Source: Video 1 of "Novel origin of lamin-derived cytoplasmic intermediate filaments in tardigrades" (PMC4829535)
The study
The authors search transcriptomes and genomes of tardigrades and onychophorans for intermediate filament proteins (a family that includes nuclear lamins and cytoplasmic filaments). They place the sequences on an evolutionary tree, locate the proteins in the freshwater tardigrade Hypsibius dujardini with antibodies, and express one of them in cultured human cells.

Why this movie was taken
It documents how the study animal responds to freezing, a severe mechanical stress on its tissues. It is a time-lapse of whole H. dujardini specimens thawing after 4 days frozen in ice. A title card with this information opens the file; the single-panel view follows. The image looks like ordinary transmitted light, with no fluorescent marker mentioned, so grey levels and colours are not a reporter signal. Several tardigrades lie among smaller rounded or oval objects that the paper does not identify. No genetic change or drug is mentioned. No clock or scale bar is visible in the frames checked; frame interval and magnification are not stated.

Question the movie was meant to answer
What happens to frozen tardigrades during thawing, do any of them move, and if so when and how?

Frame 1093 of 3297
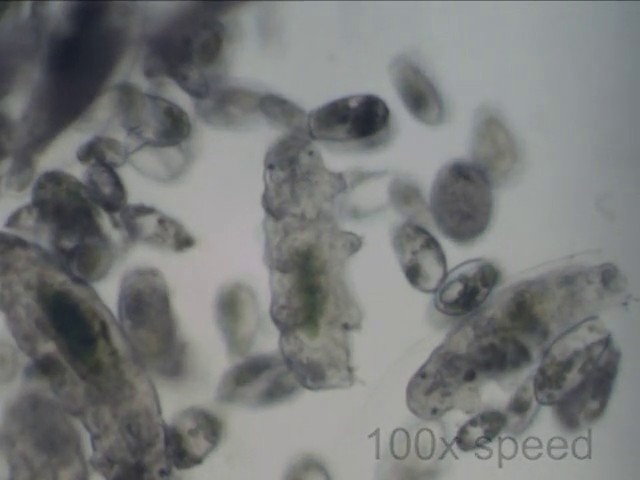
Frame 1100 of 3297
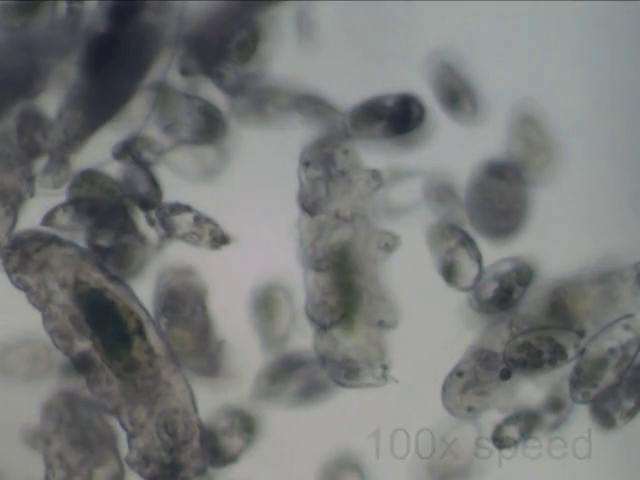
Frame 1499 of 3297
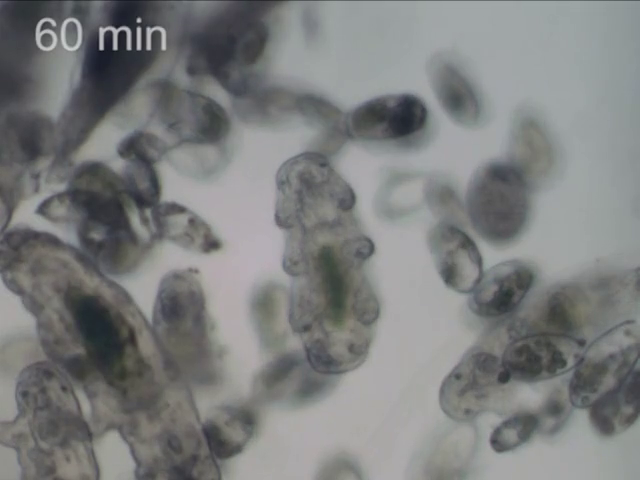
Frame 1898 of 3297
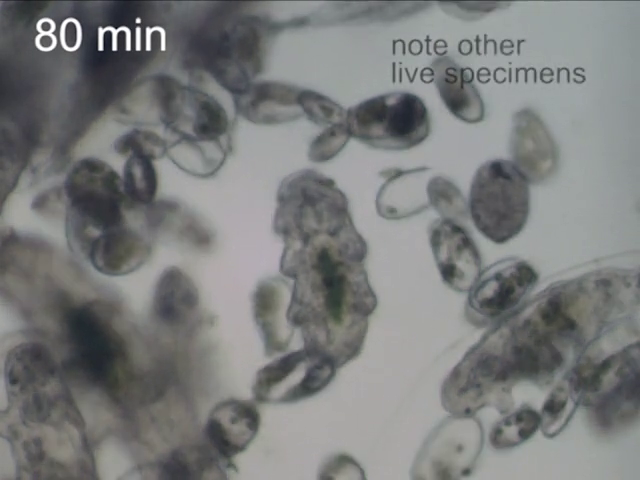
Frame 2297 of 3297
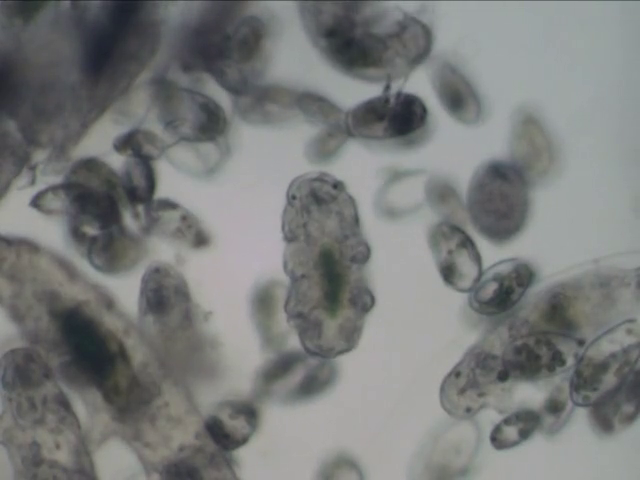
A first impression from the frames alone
The recovering animal shortens by about a quarter without clearly widening, and stays short while it can move. Seen: the central trunk is long and scalloped at 20 to 40 minutes. It then becomes steadily shorter with rounded leg bulges, and is still short at 120 minutes while its legs move. By eye its width does not increase enough to match the lost length, although I have no calibrated measurement. Known: longitudinal muscles shorten a tardigrade against its body-cavity fluid, so at constant volume the body should widen or deepen. A freshwater animal also tends to gain water when its epithelium or excretory organs fail. Inference: the 20-minute animal may be slack or overfilled, and may lose fluid as osmoregulation returns. Alternatively, it may hold a partial, tun-like contraction as a stress response after thawing. Simple swelling on rehydration would predict the opposite trend. Rolling or tilting out of the focal plane could account for part of it.

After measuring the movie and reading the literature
One thawed tardigrade slowly shortens by a quarter
In the two hours after thawing, one tardigrade that starts stretched out and almost still slowly draws in its legs and shortens by about a quarter while widening only slightly, whereas a motionless neighbour in the same view keeps its measured length.

One animal can be measured here, nothing measures its depth, and there is no unfrozen control. Cause and volume are therefore inferred.

The central tardigrade lies long, limp and almost still at 20 minutes after thawing, with claws visible on the legs along one side. Over the next 80 minutes it draws in its legs, which become rounded bulges, and shortens. The change is not a camera effect: fixed objects show one sideways jump and no change of scale. Hand-traced length falls from 255±2 to 186±2 px, or 27%. Tracking from eyes to rear gives 30%, and the dark gut shortens similarly. Shortening starts earlier than the first reader placed it and runs as a slow decline with one pause, not as a sudden step.

The lower-right tardigrade shares the light and the water. Its image changes no more than a static cyst does, and its landmark distance stays within about 2% from start to end. So one of one measurable reviving animals shortens, and none of one motionless animal. The neighbour may be dead. A third animal, lower left, does not visibly shorten although its region changes; it is too blurred to count either way.

Does the animal lose volume? Width rises 5-9%, whereas about 17% would keep a round body at constant volume. That supports "without clearly widening", but not fluid loss. The animal rolls between views, and the volume index first rises 14% before falling, so posture alone can move it by almost the claimed amount. A published comparison warns that geometric volumes in this species depend on orientation. Tilt changes somewhat, but head and rear are similarly sharp through most of the shortening, so tilt alone is unlikely.

My best reading is slow muscular contraction with leg withdrawal as function returns. The 20-minute shape resembles the healthy extended animal of Fig. 1, and the later one is stubbier, so deflation from an overfilled state need not be the main event. It may contribute: immobile, inflated, stretched bodies are known in oxygen-starved tardigrades, which can recover. Muscle-driven shortening is known from tun formation. Frozen animals of this model are reported not to form tuns, and this one shortens far less than a tun does.

The source paper reports leg movement and recovered locomotion, and the passages found do not mention shortening. What is left as new is a post-thaw length record in one animal. Focal stacks of many thawing and unfrozen animals would settle volume and cause.

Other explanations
1. Deflation of an inflated, asphyxia-like body as osmoregulation returns (0.35 as contributor, 0.2 as main cause). For: hypoxic tardigrades become immobile, inflated and stretched with protruding legs (PMC10507709); widening falls short of constant volume. Against: starting aspect ratio resembles Fig. 1; width does not fall between frames 451 and 2299. Missing test: depth.
2. Partial tun-like stress contraction (0.2; overlaps the best explanation). For: leg withdrawal, shortening. Against: about a quarter of length is far less than tuns; the animal moves; cryobiosis is reported not to form tuns.
3. Pitch as sole cause (0.05). It needs about 45 degrees, a depth difference near 170 px for a body about 70 px wide. Head and rear are similarly sharp through most of frames 1250-2250, and the measure responds to the refocus near 1897. Against my reading: before frame 1000 the head is sharper than the rear, and after 2600 the reverse, so tilt does change somewhat.
4. Roll about the long axis: it occurs (legs on one side early, both sides later). It cannot shorten the body but biases width and volume, which is why volume loss is not established.
5. Zoom, drift or splice (below 0.02): excluded by fixed objects and the lower-right animal.
6. Evaporation raising osmolarity (about 0.1): not excluded; a dead neighbour need not respond.
7. Ordinary posture change unrelated to thawing (about 0.15): needs unfrozen animals; not excluded.

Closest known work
Nearest: PMC10507709 (opened). Hypoxic Richtersius and H. exemplaris become immobile; asphyctic animals are described as inflated and stretched, and many regain movement. Same: extended immobile state before movement. Differs: hypoxia, and no length-time record in the passages read. Left as new: a length-time course after thawing, in one animal.
PMC10793892 (opened): H. exemplaris cryobiotes globular, not tuns; fixed around thaw, no post-thaw course found.
PMC3877342 (opened): muscle-mediated contraction in tun formation, 87% volume loss; drying, not thawing.
PMC10620314 (opened): marine Echiniscoides swells and is immobile in ultrapure water, reversibly; osmotic shock.
PMC11116526 (opened): volume imaging of H. exemplaris; geometric volumes inaccurate and orientation-dependent.
PMC13257105 (opened): H. exemplaris immobilised by cyanide; no shape course in the passages read.

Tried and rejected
Green-threshold gut size: unstable, only dark-patch length used. Gut narrowing as evidence of volume loss: rejected, early mask touches the box edge. Eye separation as roll gauge: rough only; hand values 40-47 px, tracker drifts to 50-60. Lower-left animal as length control: rejected, scores fall below 0.5, and its automatic gut length rises from about 92 to 118 px as it goes out of focus. Top-edge live animal: cut by the frame. Ten literature searches found no paper on shape over time after thaw; open titles and abstracts only. First gut script failed.

